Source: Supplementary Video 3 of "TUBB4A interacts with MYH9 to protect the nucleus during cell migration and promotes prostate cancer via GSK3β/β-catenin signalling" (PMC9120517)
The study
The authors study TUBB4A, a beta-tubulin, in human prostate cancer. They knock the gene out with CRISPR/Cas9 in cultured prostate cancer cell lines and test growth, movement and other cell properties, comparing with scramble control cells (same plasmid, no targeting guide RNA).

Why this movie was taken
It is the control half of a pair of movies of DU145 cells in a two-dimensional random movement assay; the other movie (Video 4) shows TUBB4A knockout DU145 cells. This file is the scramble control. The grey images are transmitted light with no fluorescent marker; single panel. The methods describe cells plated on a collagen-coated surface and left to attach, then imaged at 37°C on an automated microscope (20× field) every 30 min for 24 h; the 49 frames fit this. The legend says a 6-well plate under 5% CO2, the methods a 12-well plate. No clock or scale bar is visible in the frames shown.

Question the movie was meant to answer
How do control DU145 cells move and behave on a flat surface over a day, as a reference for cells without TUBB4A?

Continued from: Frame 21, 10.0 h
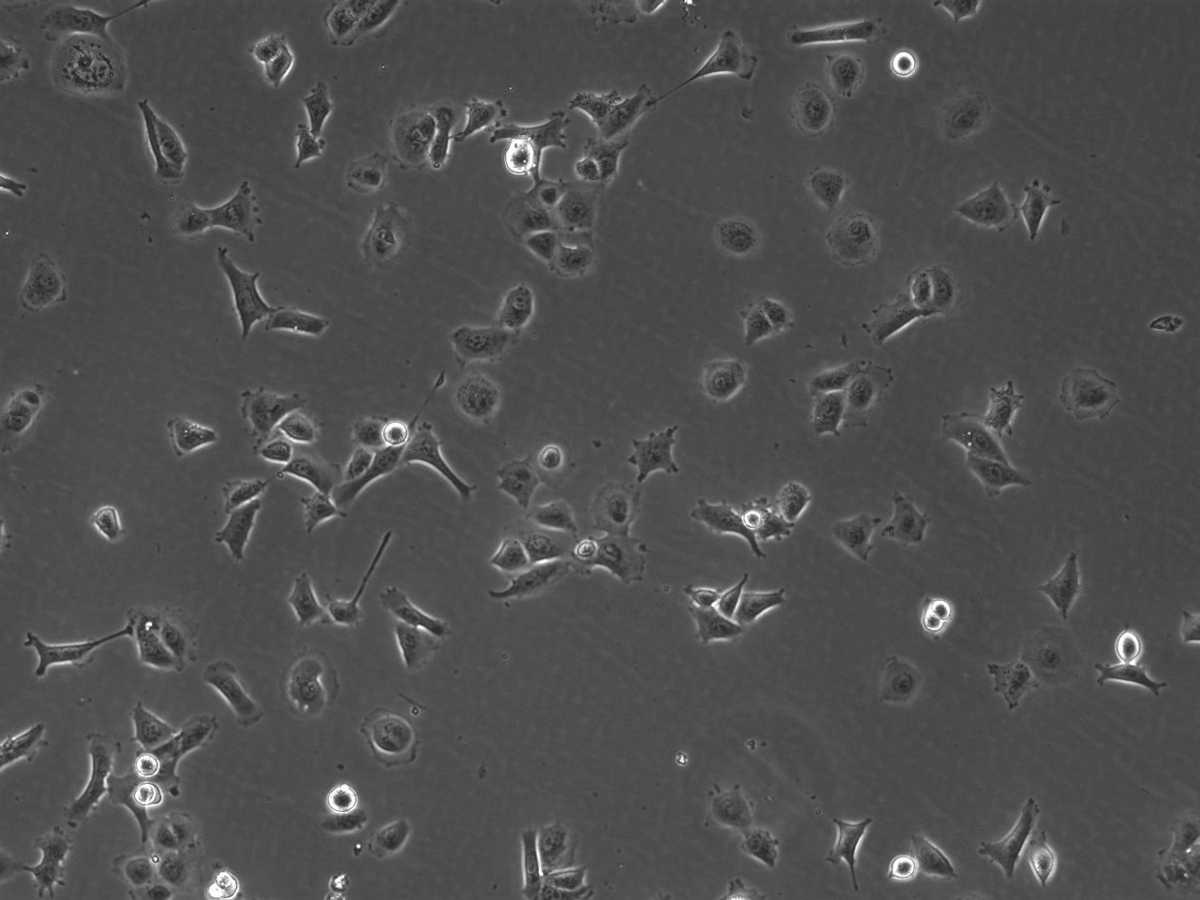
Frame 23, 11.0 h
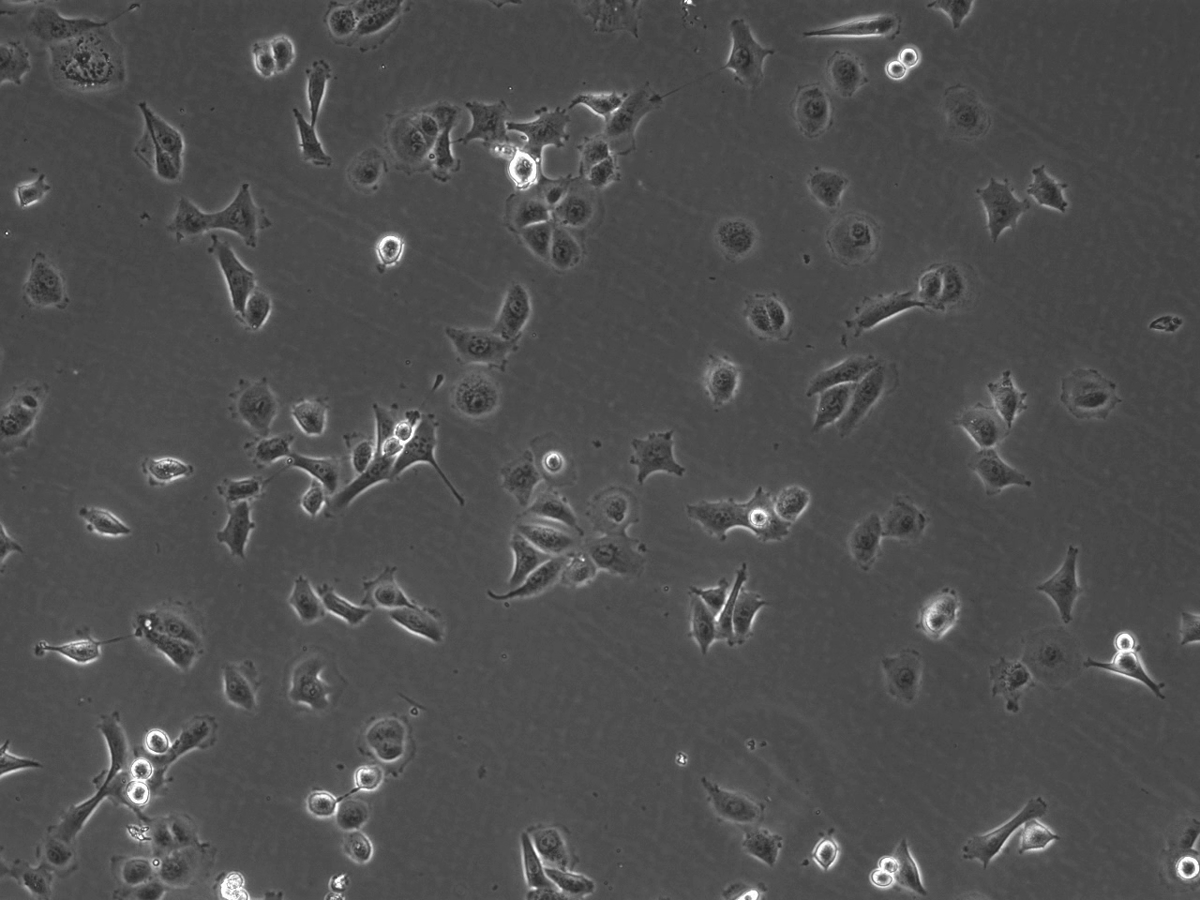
The DU145 cells complete the divisions left unproven at 10.0 h. The left-cluster sphere is a doublet by 10.5 h, and those at upper right and lower right split by 11.0 h, so all three roundings were mitotic. The far-right oval, still single at 10.5 h, is also two round bodies at 11.0 h above its flat partner. Another sphere, low in the left half, shows a rougher route: by 10.5 h it is a stretched, heavily lobed mass that resembles a dying cell, yet at 11.0 h two smooth round bodies are joined by a thin strand. Intense cortical blebbing during cytokinesis probably explains this, so blebbing alone should not be scored as death. Entry continues as a flat cell below the upper-left group rounds by 11.0 h. Two lower-right cells instead round at 10.5 h and re-extend undivided.

The large upper-cluster sphere, now three hours rounded with small fragments beside it, may be arrested or damaged. Right of centre, where three bright bodies lay in a row at 9.0 h, one small bright sphere again sits on spread cells, so most of that material has re-attached, though its division cannot be fully traced.

Below the left cluster, the thin tail collapses within 30 min and the cell shortens, consistent with a held rear finally releasing its adhesion.

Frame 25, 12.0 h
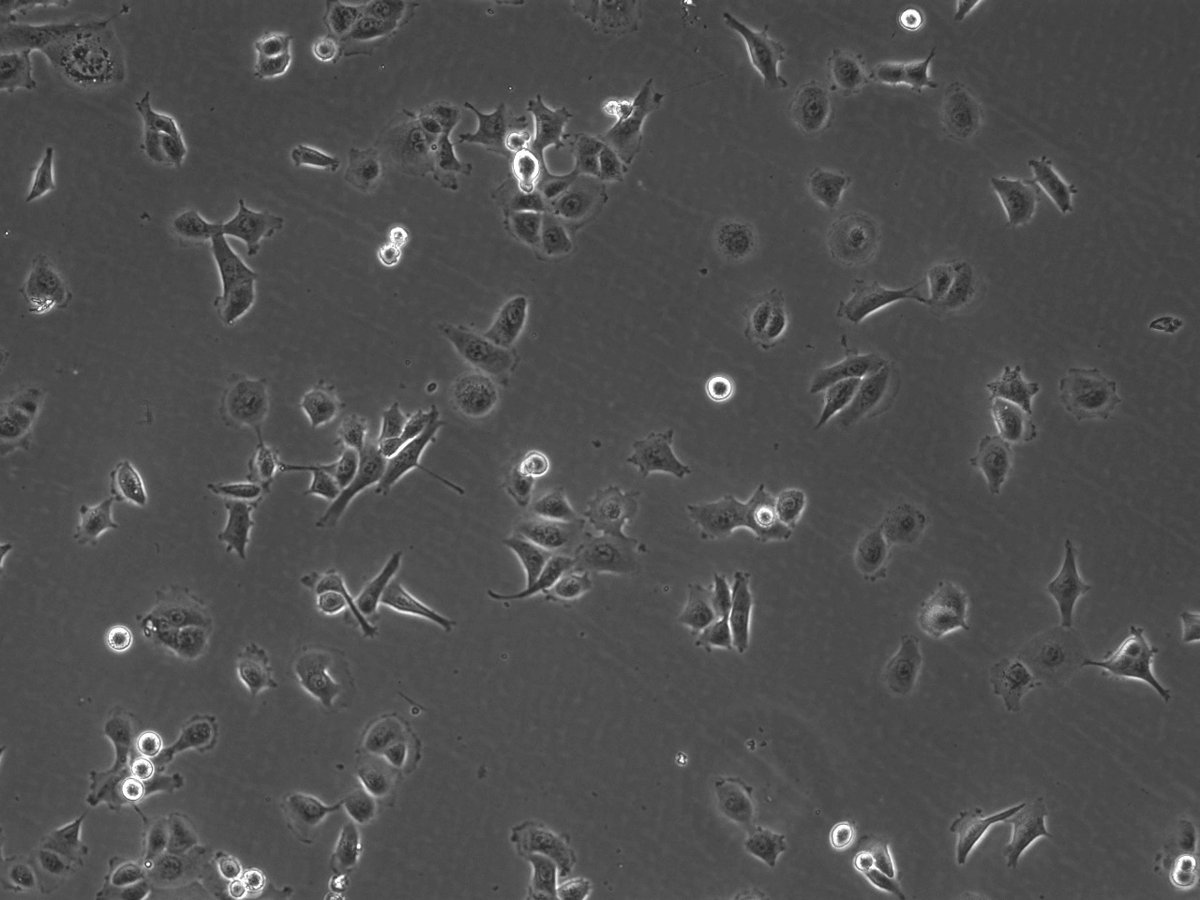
The DU145 cells divide and re-spread quickly. The sphere below the upper-left group becomes a doublet by 12.0 h. The strand-linked daughters low in the left half flatten by 11.5 h, strengthening the view that their earlier blebbing belonged to a successful division. The left-cluster and upper-right doublets also spread. Migratory shape again gives way to rounding: the spindle at the top right becomes a sphere between 11.5 and 12.0 h, and a tailed cell at lower left rounds by 11.5 h, leaving a small fragment, probably torn from its anchored rear. A flat cell right of centre also rounds; none of these three has cleaved.

The large upper-cluster cell remains undivided after four hours, favouring arrest or damage. Nearby, a flat cell rounds by 11.5 h and is lobed at 12.0 h, so cytokinesis and death remain possible. Three spheres at lower left neither spread nor visibly divide.

Between divisions, two far-left cells change shape and draw close together, while a many-pointed cell in a small group at mid-left becomes a spindle by 11.5 h, again showing short-lived polarity.

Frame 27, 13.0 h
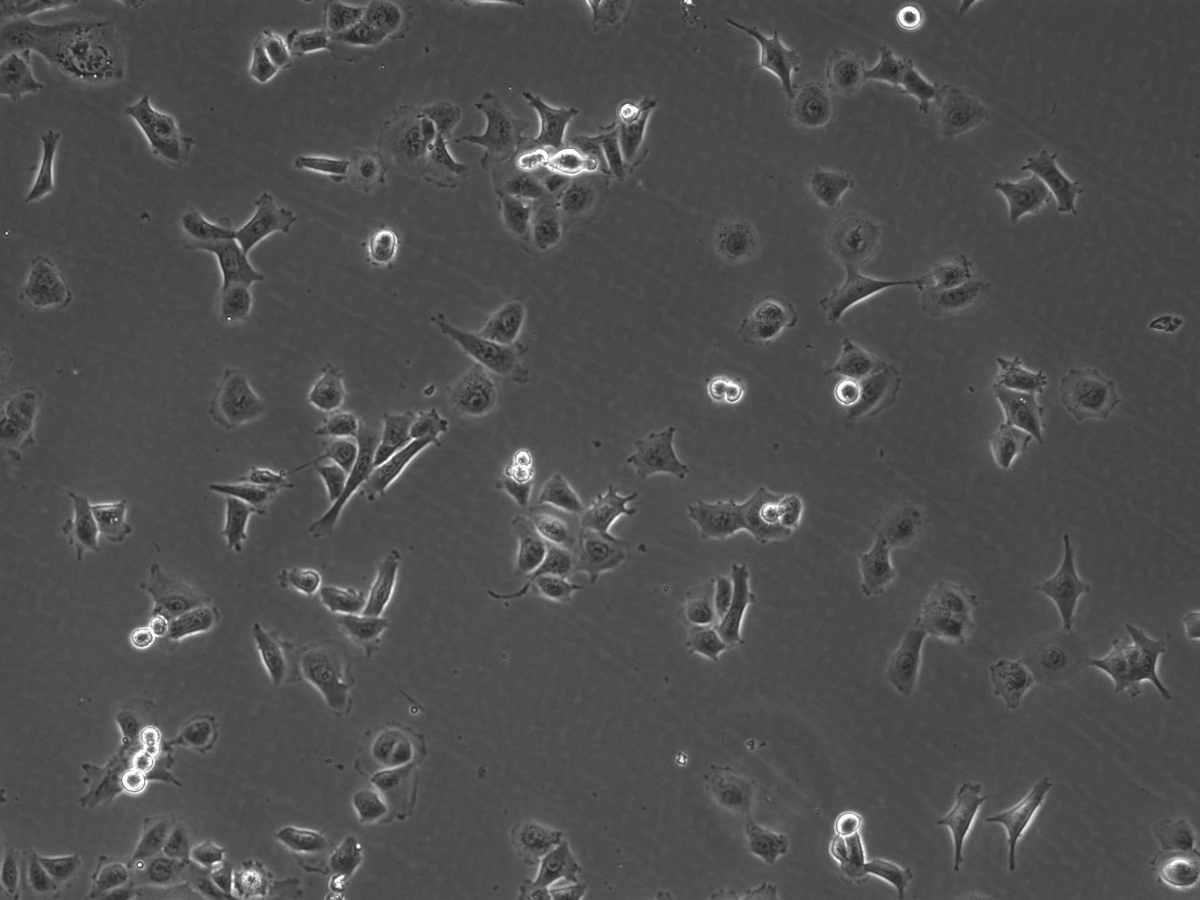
Division keeps pace with re-attachment in the DU145 cells, though not every doublet resolves cleanly. The isolated sphere near the centre cleaves by 12.5 h, and the sphere above the lower-centre cluster becomes a doublet at 13.0 h. At lower left, the tailed cell that rounded earlier is also a doublet at 13.0 h, so it was in mitosis, and the uppermost of the three spheres stretches at 12.5 h and forms two unequal bodies by 13.0 h, either an uneven cleavage or a large bleb. A flat cell in a trio right of centre rounds by 12.5 h and is still undivided. The doublet below the upper-left group draws together and is one oval at 13.0 h; overlapping daughters or a regressed furrow could explain this, so its division is now less certain. The large upper-cluster cell swings about a quarter turn with its lobed neighbour after 12.5 h and becomes spindle-shaped, without cleaving after five hours.

Between divisions, the left cluster's long tail retracts within 30 min, probably by rear adhesion release. Three spindles below it shorten at 12.5 h, and some re-extend along new axes. The flat sisters right of centre pivot around each other with little displacement, so motility need not carry cells far.

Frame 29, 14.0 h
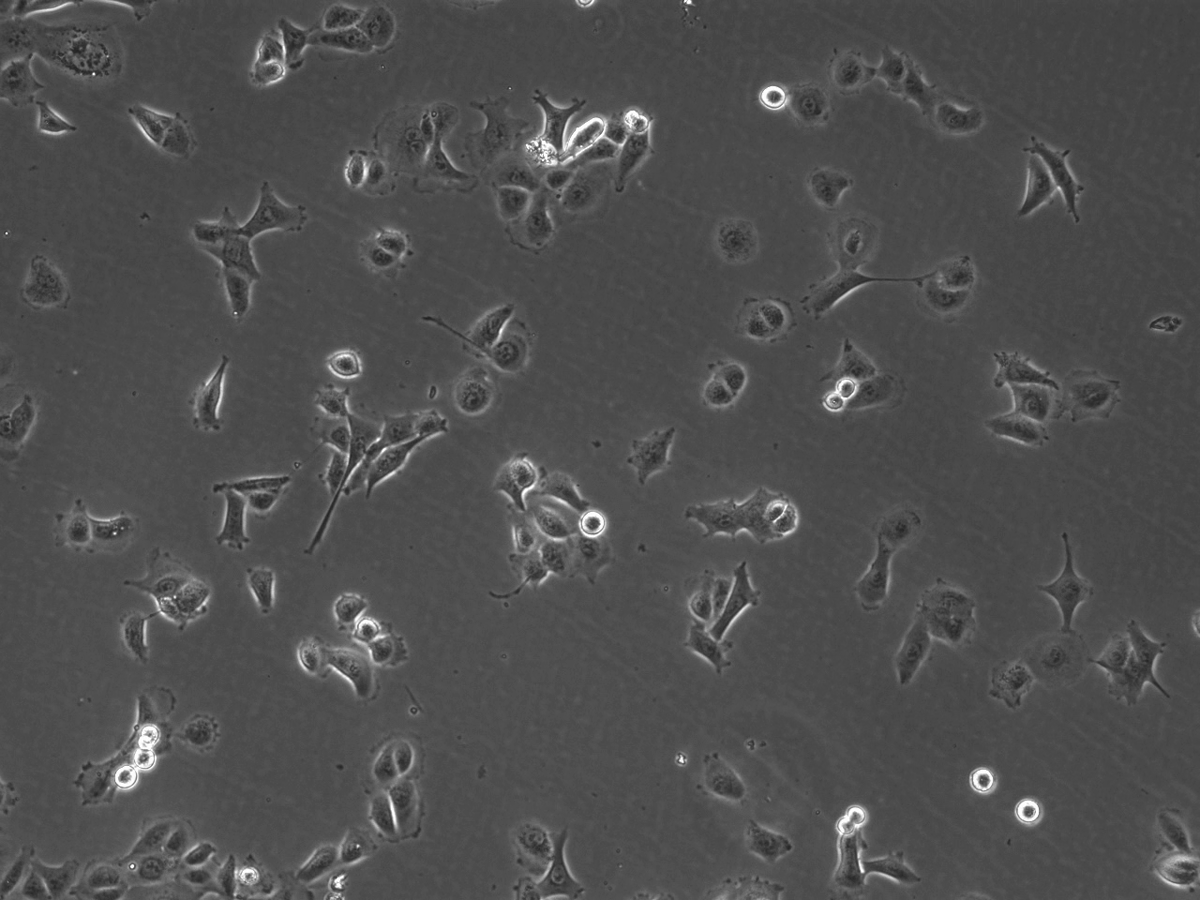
The DU145 cells again trade polarised shapes for mitotic rounding. Two neighbouring spindles at lower right shorten into teardrops with thin tails by 13.5 h and are spheres by 14.0 h, so they probably entered mitosis almost together, perhaps as sisters. In the lower-centre cluster, a many-pointed cell contracts while still held by radial spikes, probably retraction fibres left at old adhesions, then becomes a sphere. None of these three has cleaved, but a nearby lower-right sphere perched on a spread cell is a doublet by 14.0 h. The sphere in the trio right of centre is a doublet by 13.5 h, while the isolated central daughters flatten within 30 min.

The oval below the upper-left group now spreads as two cells, so overlap rather than furrow regression explains its earlier merging. In the upper cluster, the lobed body beside the large undivided cell becomes a granular, fragmented mass by 14.0 h, favouring death over cytokinesis. The large cell elongates and turns but remains undivided after six hours.

Near the centre-left, a cell gathers its body against its neighbour while a long tail persists, probably from slow rear release.

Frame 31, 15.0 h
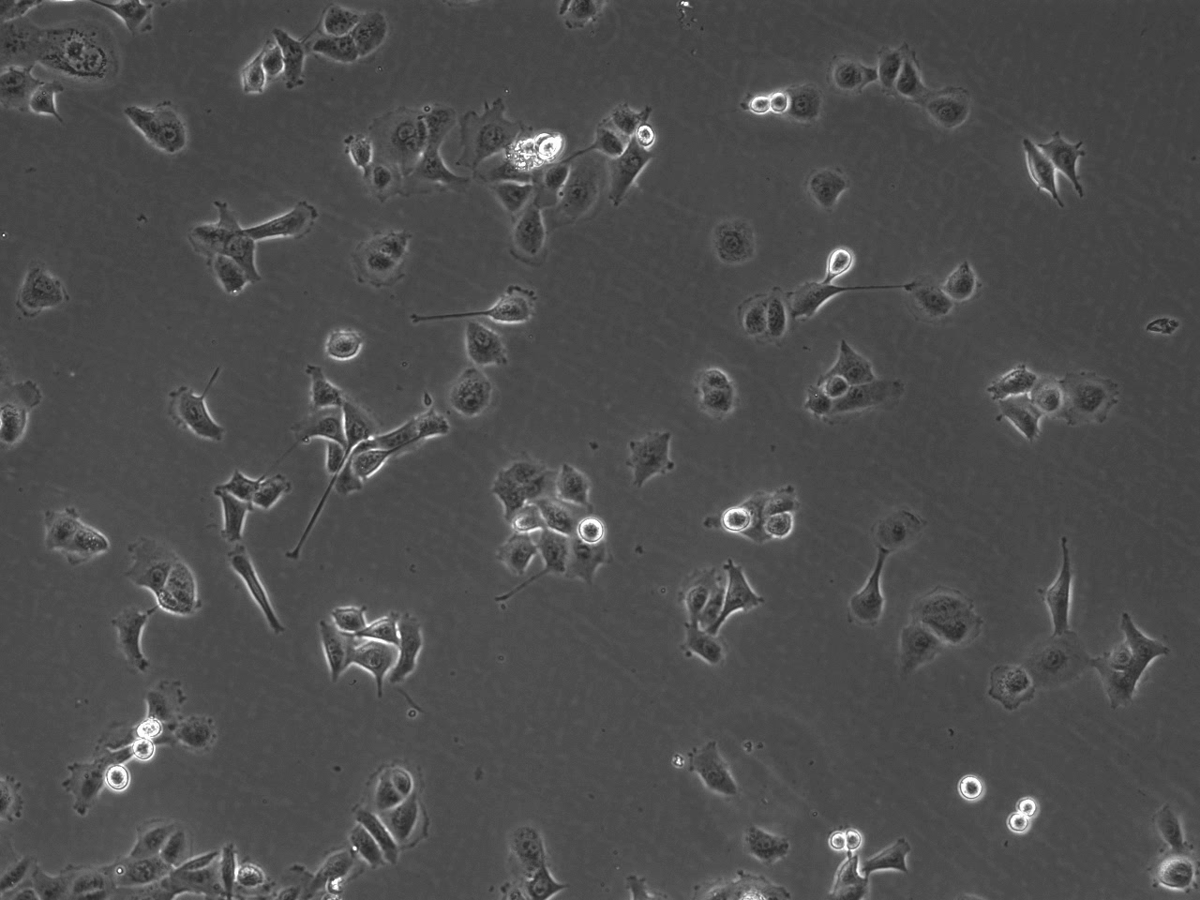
Mitosis resolves in some of the DU145 cells rounded at 14.0 h. The upper-right sphere beside a flat cell is a doublet by 14.5 h, and so is one of the two neighbouring lower-right spheres. Its partner is still undivided at 15.0 h, so near-simultaneous rounding did not bring near-simultaneous cleavage. The lower-centre sphere also waits, while the bright doublet right of centre flattens among its neighbours. Entry continues: in a small group right of centre, an elongated cell with a drawn-out tip becomes a sphere between 14.5 and 15.0 h, and a flat cell above a long-tailed neighbour shrinks to a bright teardrop. Neither has cleaved.

Near the centre-left, the tailed cell slides past its neighbour and now has a ruffled front opposite a straight tail, so the persistent tail accompanies renewed polarity. At lower left, a compact cell extends into a long spindle by 15.0 h.

In the upper cluster, the large undivided cell oval at 14.5 h is replaced by a smaller bright body against the granular mass. It may have contracted, but an adjacent armed cell also disappears, leaving identity uncertain.

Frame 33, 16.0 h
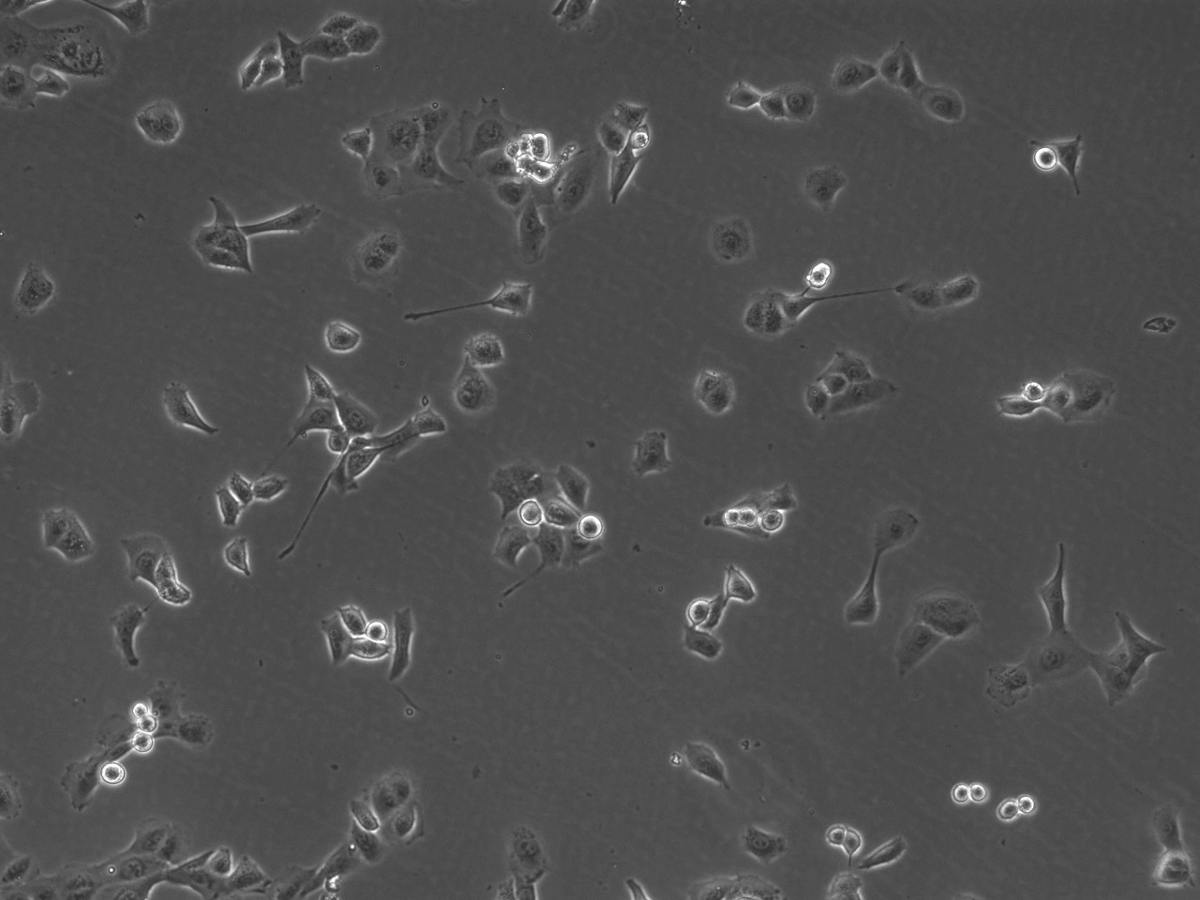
The DU145 cells finish divisions already under way, but movement begins to fade in this interval. The delayed lower-right partner is lobed at 15.5 h and a clean doublet by 16.0 h, about an hour after its neighbour, so neither cell was blocked. In the small group right of centre, the sphere splits by 16.0 h as a cell beside it rounds. One of two touching spindles at upper right rounds by 15.5 h, and cells in the lower-centre, lower-left and far-right groups also become rounder; mitotic entry and general contraction cannot be told apart here. The first lower-centre sphere is still undivided after two hours. The teardrop rounds on a thin retraction thread, then elongates, possibly starting to cleave.

Shapes now shorten more than they extend: the long lower-left spindle collapses into a compact cell between 15.5 and 16.0 h, the tapering upper-left pair draws into a blunt outline, and the tailed cell near the centre-left keeps its tail but loses front ruffles and barely advances. Successive images become clearly more alike after 15.0 h. The whole field also shifts slightly between 14.5 and 15.5 h and stuck debris starts to lose contrast, so a change in the chamber or optics coincides with the slowdown.

In the upper cluster, the bright body breaks into several lobes with scattered fragments, strengthening the case for death there.

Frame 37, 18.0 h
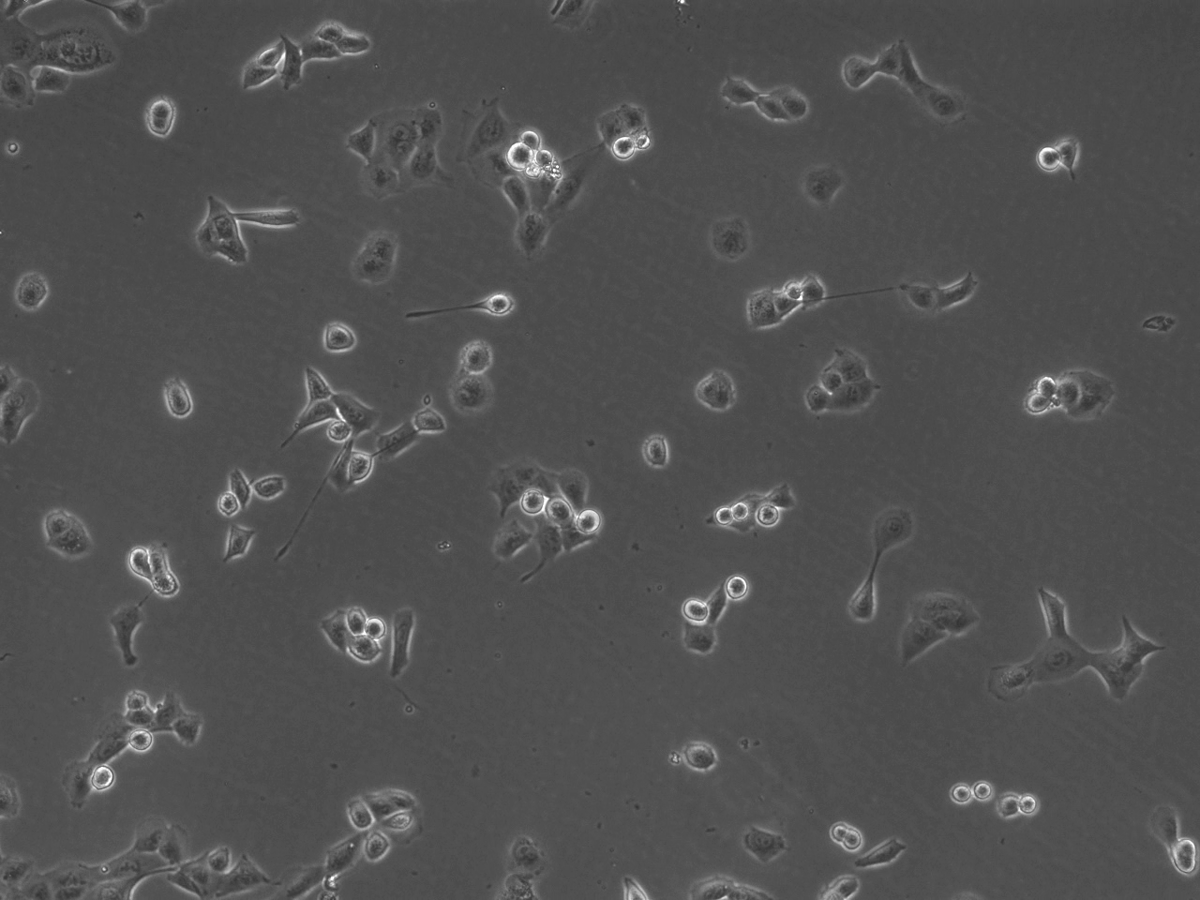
The DU145 cells contract across the field and almost stop travelling, while mitosis and re-spreading slow. Between 16.5 and 18.0 h a typical cell outline shifts only about 2% of a cell diameter per half hour, against about 5% through most of the first 15 h. Flat cells at the centre and left and a touching pair at upper left shrink into compact, smooth-edged ovals, mostly by 17.0 to 17.5 h. The tailed cell near the centre-left loses its broad front by 17.0 h but keeps its tail, so protrusion fails while the old rear adhesion holds.

Division is not wholly blocked: the elongated sphere right of centre becomes a doublet by 16.5 h, with one daughter flattening by 18.0 h. But both lower-right doublets and the pair right of centre stay round for two hours, when earlier daughters flattened within about one. The lower-centre spheres also remain undivided, one for four hours.

The paired knockout movie slows from the same time with the same sideways shift of the field, and stuck debris loses about 40% of its contrast, whereas the PC3 control movie keeps moving. A shared disturbance of the DU145 run, such as cooling, pH drift or evaporation, therefore fits better than a property of these control cells; its nature is unknown.

The dying mass in the upper cluster blebs heavily at 16.5 h, then leaves smooth spheres and granular debris.

